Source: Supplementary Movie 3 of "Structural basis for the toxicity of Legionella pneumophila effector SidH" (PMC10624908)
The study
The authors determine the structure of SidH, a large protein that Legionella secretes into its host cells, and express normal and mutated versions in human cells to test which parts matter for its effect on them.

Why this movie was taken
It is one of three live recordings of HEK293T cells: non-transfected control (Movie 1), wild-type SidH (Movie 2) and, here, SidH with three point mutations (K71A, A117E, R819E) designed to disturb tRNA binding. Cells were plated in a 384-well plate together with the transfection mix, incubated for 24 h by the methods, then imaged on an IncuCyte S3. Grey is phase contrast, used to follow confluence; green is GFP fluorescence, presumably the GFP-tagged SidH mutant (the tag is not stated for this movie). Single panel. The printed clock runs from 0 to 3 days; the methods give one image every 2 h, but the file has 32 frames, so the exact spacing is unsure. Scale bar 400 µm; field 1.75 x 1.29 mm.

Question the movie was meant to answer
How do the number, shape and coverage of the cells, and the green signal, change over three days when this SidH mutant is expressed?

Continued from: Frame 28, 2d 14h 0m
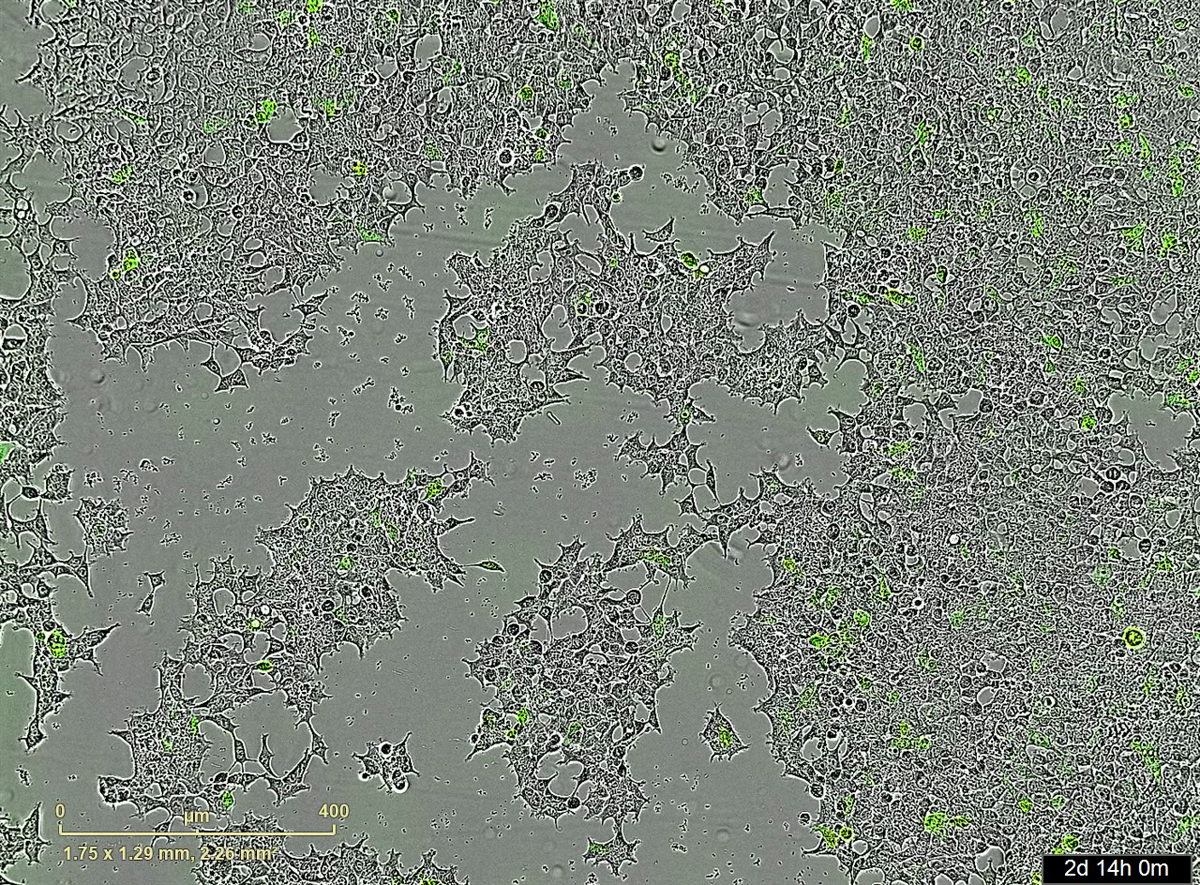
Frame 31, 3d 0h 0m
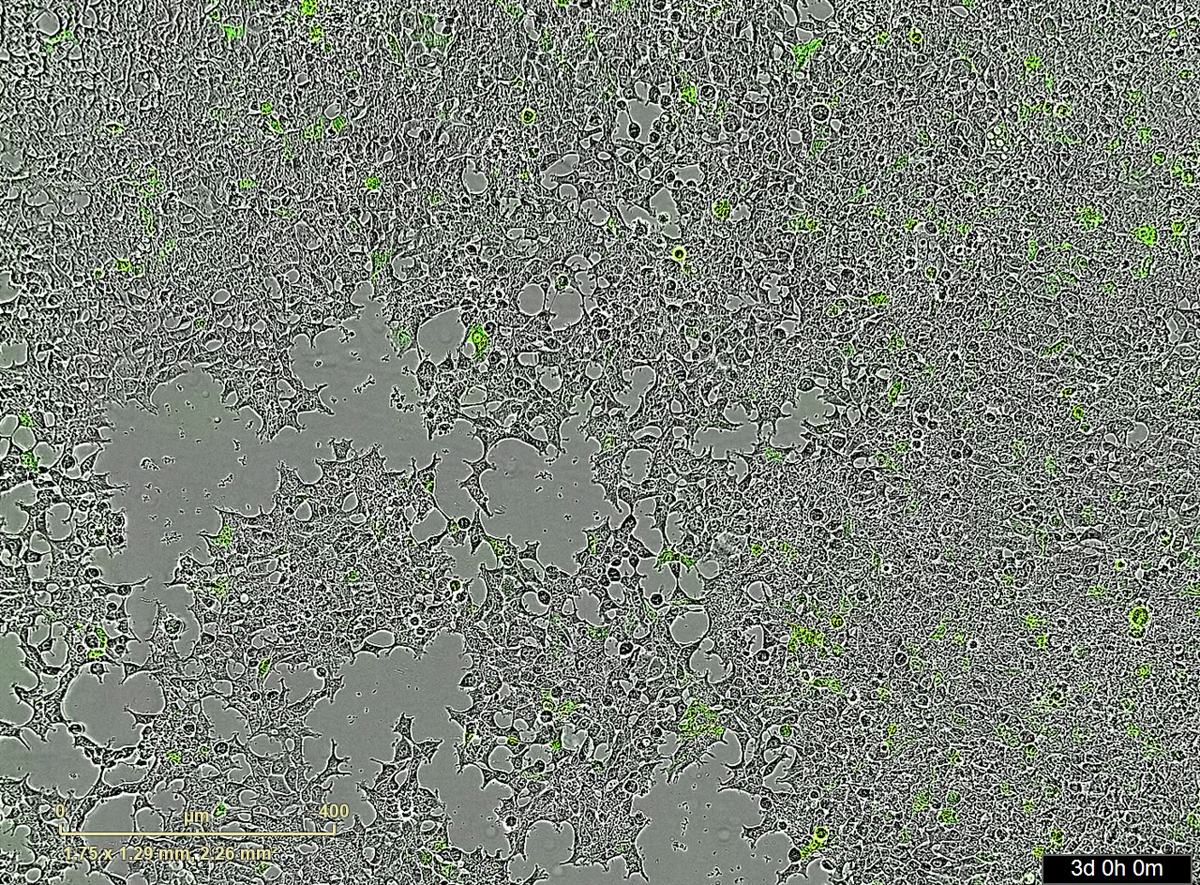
The HEK293T culture is approaching confluence, covering nearly 90% of the surface, with crawling edges and probably division filling most of the remaining space. The central patch met the upper sheets through spiky extensions by 66 h and was broadly continuous with them by 72 h; the clock skips the hours between. The openings left at lower left and centre have smooth, concave rims, as expected where actomyosin tension pulls between anchored cells.

Expressers still differ. A small labelled island reached the lower-right sheet by 64 h, and labelled cells now lie spread in the tissue there. On the central patch's upper edge, what looks like one expresser rounded at 64 h and was still small, round and bright at 72 h, too long for ordinary mitosis and perhaps dying. The large expresser in the lower-right sheet persists after 36 h, though its outline has become less regular.

Labelled cells remain a minority, so near-confluence mainly reports cells with little or no visible GFP. At the same clock time the non-transfected control is fully confluent, while the wild-type SidH culture covers only about a quarter of the surface, with most labelled cells round or lobed. The mutant culture thus lies much nearer the control, as expected if tRNA binding drives the harm. With one well each and unknown expression levels, a lower dose of the mutant could give the same result.

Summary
HEK293T cells attach through adhesions, pull with actin-based traction, join weakly to neighbours and divide, so a sparse population becomes a sheet. Here some also translated plasmid, presumably the GFP-tagged SidH mutant. At 0 h, cells were single or in small clumps covering about 6 to 8% of the surface. By 8 h many had flattened and begun merging. GFP confined to cells appeared from about 12 h and marked many more cells by 26 to 34 h, mostly in spread cells within patches. Some clumps stayed rounded and then respread, and patches repeatedly joined and pulled apart, showing that traction could outpull adhesion. From 42 to 62 h the islands fused into broad sheets, and by 72 h they covered almost 90% of the field, leaving smooth-rimmed openings at left and centre. Growth of this size requires division, although few divisions could be followed. A few expressers rounded for many hours, while most cells had little or no visible GFP.

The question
Cell number and coverage rose strongly, from sparse at 0 h through islands at 34 h (about 26%) and sheets at 54 h (55%) to near-confluence at 72 h. Cells changed from round or angular to spread and spiky, then tightly packed. The early broad green signal was background, since the non-transfected control shows it too. GFP within cells emerged at 12 to 16 h, spread to more cells and remained in a scattered minority at 72 h; background and display scaling prevent dose measurement. Starting from similar sparse coverage, the control reached full confluence by about 66 to 72 h, whereas wild-type SidH cultures reached only about a quarter, with most labelled cells round or lobed. The mutant therefore behaves much more like the control, though it lags it (about 55% against 80% at 54 h). This fits weaker tRNA binding relieving toxicity, but does not prove it: there is one well each, expression levels are unknown, and unlabelled cells dominate growth.

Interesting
First, one large, round expresser on the lower-right sheet seemed to persist from 36 to 72 h without visible division or lysis. It appeared bright within one 2 h step, so it may have been a loose, already rounded cell that settled there. Another, in the upper right, was seen to change from spread to round by 48 h and was gone by 58 h. Residual activity of the mutant could cause arrest or slow death, but transfection stress is equally possible. Time-lapse with DNA and death dyes, set against GFP-only cells, would test this.

Second, visible GFP stayed in a minority while the sheet expanded. Between 48 and 72 h labelled areas became more numerous, while their share of the cell area fell modestly. Expressers or their daughters thus may almost keep pace, with some dilution of plasmid and protein; late expression could add to them. A nuclear marker, lineage tracking and calibrated GFP would separate these.

Third, many cells were barely spread at 0 h and GFP appeared only 12 h later, which is surprising after a 24 h incubation. The non-transfected control is just as sparse and poorly spread at 0 h, so delay caused by transfection is unlikely and the clock probably starts nearer plating. Acquisition metadata would settle it.

